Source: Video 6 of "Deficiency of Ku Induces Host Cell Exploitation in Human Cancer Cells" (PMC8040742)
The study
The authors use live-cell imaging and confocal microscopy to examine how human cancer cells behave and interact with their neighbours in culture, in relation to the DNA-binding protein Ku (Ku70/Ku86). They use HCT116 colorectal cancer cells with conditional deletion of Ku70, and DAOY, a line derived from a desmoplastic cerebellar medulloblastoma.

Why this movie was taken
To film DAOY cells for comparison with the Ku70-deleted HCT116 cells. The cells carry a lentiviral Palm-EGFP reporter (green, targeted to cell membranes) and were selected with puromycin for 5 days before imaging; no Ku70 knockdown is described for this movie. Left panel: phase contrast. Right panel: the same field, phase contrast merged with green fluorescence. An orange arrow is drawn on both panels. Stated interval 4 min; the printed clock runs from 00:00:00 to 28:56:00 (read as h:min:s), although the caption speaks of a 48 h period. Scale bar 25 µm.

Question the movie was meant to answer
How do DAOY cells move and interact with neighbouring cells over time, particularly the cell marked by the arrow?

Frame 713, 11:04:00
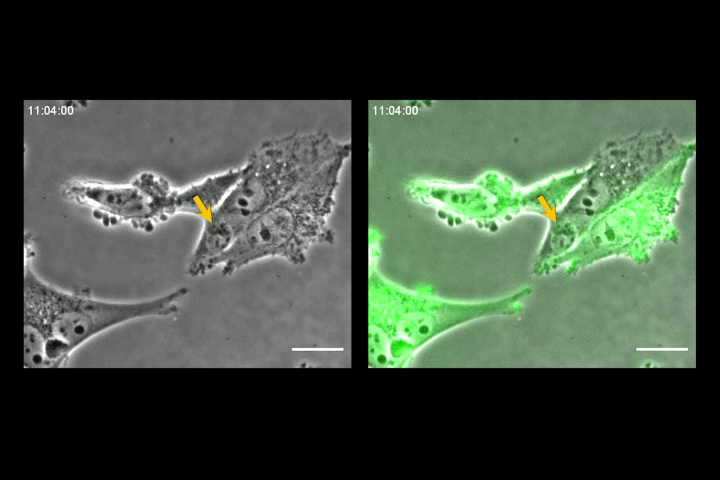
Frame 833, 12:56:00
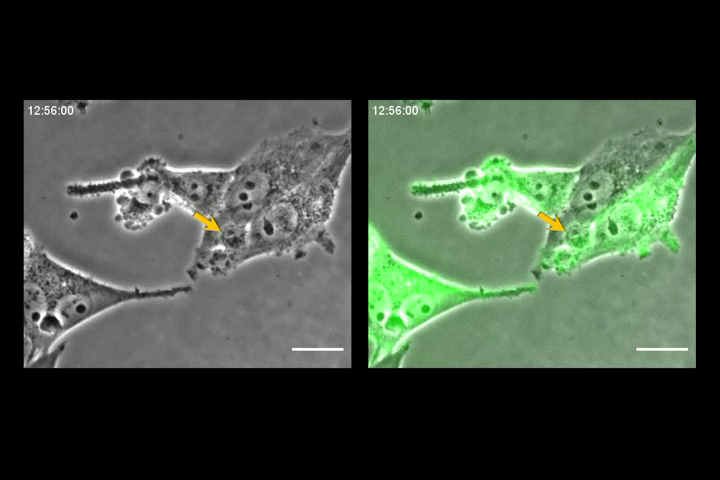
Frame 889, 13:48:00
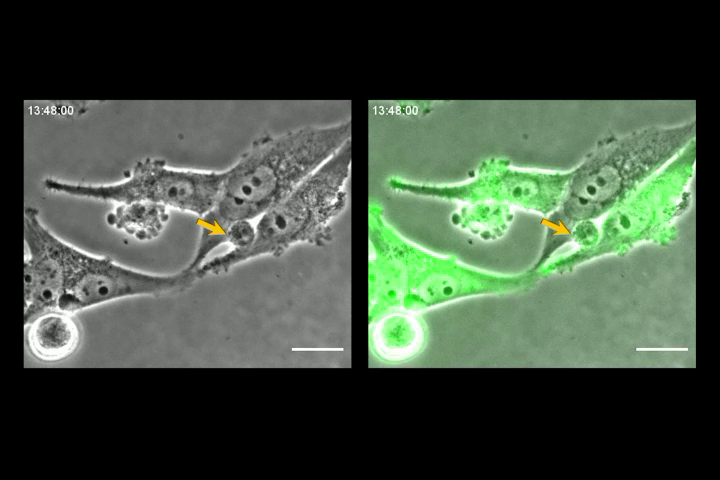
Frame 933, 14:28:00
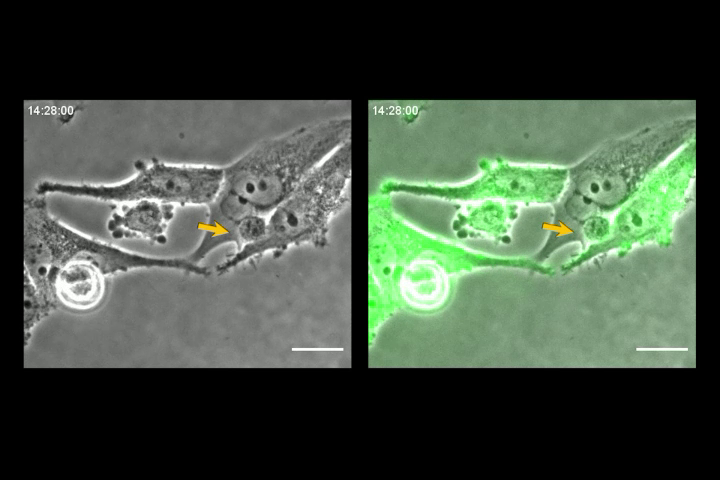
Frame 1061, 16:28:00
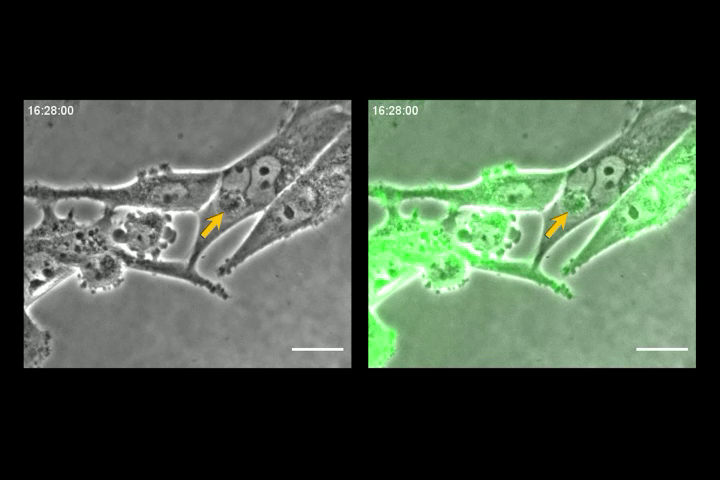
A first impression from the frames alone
The arrowed body is exposed and then covered again by the same host, apparently intact. After a long stay within the host's outline, the body bulges into an open cleft (13:08 to 14:20), still round, granular and labelled. The host's thin margin then spreads around it, and by 15:40, when the right-hand cell has peeled away, the body stays with the host. The two coverings look different: the first as the body moved across a junction, the second as the host edge advanced. Exit of inner cells is known in entosis, but recapture by the same cell within about two hours would suggest a reversible, unsealed state or repeated wrapping of one target. A body lying under or over a moving lamella remains a good alternative.

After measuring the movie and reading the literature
Small cell leaves its host, then returns
In one filmed event, a small cancer cell lying in or against a larger cell slips across to the neighbouring cell for about one and a half hours and then returns to the first, as the authors already state in a supplementary figure.

The key test, whether the body is ever enclosed by a host membrane, cannot be run on these widefield images; what follows concerns projected outlines of one body in one event.

The arrowed small cell does leave the outline of its low-reporter, binucleate host and come back. At about frame 817 (12:40) it lies over the host with no gap around it. From 833 to 937 (12:56 to about 14:32) it sits between two bright triangular clefts. A thin host lamella then advances, both clefts close by 953-977, and by 985 the right-hand cell has drawn away with the body back in the host outline. It stays round and granular.

The picture of a body bulging into an open cleft needs narrowing. At most 29% of its perimeter faces a bright gap; the rest presses on two cells. Because the right-hand cell carries much more reporter than the host, overlap can be tested. Green over the body rises from 65-75 to 103-120 at 833-865, in 5 of 5 frames, where full overlap predicts 105-118, and returns to 62-65. When the same body later rounds up with a bright rim inside the host, green stays at 49-60 in 10 of 10 frames, so rounding does not explain the rise. Against a longer overlap, the fraction is only 0.26-0.61 at 881-929, is already about 0.3 before the event, overshoots at 841, and the host-facing half brightens too. So the body is strongly superposed on the neighbour for about half an hour, and then held beside it, bordered by a green crescent.

A cell sliding over or under two lamellae would look the same. Companion movies show cells on giant cells. The weak halo and displaced host nuclei lean the other way but do not decide it. The same round trip was seen in 0 of 4 other movies, sampled only. Unsealed pocket, repeated wrapping and driving cell are untested.

The event is already in the source paper. The legend of Supplementary Figure S4 says the cell began to translocate at 12:52, was between neighbours at 14:16 and returned to the previous host at 15:24; panels S4C, D, G and H show it. The authors also say docking and immersion could not always be separated. Exit and reversible entrapment of live inner cells are known elsewhere. What remains new is a small measurement, so I score it low.

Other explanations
1. Body above or below moving lamellae, never enclosed (about 60%). For: widefield images; no change of shape across two junctions; small cells in Movies 7 and 9 appear to sit on or over giant cells; the authors say docking and immersion could not always be told apart. Against: no strong halo over the host at most times, unlike the Movie 7 rider, and it abuts displaced host nuclei; a cell under the host could do both.
2. True exit from an unsealed pocket and recapture by the same host (the first reader's idea; part of the 35% enclosure option). For: clefts open and the host edge advances. Against: never free in medium; no membrane or z evidence.
3. Capture by the right-hand cell and return transfer (the rest of the 35%). For: overlap at 833-865 and crescent. Against: overlap drops to 0.26-0.61 while still in place; host contact is kept.
4. Fragment or dying remnant, not a cell (about 5%). For: no clear nucleus at these frames. Against: continuity with an earlier cell.
5. Image artefact or rounding alone (about 1% for the whole sequence). Against: rounding control and unclipped pixels.

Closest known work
Nearest: PMC8040742 (source, opened): the same event at nearly the same times. What is left as new is only the overlap measurement and the observation that the body is held between two cells rather than exposed.
PMC8885815 (opened, passages): MDA-MB-231 cells entrapped by RPE1 and then exiting, reversible within hours, confocal; differs in cells, and no return to the same host in passages read.
PMC5624876 (opened, passages): adherent MCF7, 4 of 13 inner cells exited; outer cells encircle inner cells with a flattened protrusion; no recapture in passages read.
PMC10907354 (review, opened, passages): 12-18% of internalised cells released and normal afterwards; no recapture in passages read.

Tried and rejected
Exposure to open medium as the whole story: rejected, at most 29% of the perimeter faces a gap. Green rise from rounding, halo or clipping: rejected by the late control and by unclipped pixels. Full overlap throughout 833-937: rejected by 0.26-0.61 at 881-929. Spliced frames: only isolated near-repeats. Enclosure from phase halo: inconclusive. Literature searches returned no same-host recapture; open-licence titles and abstracts only.

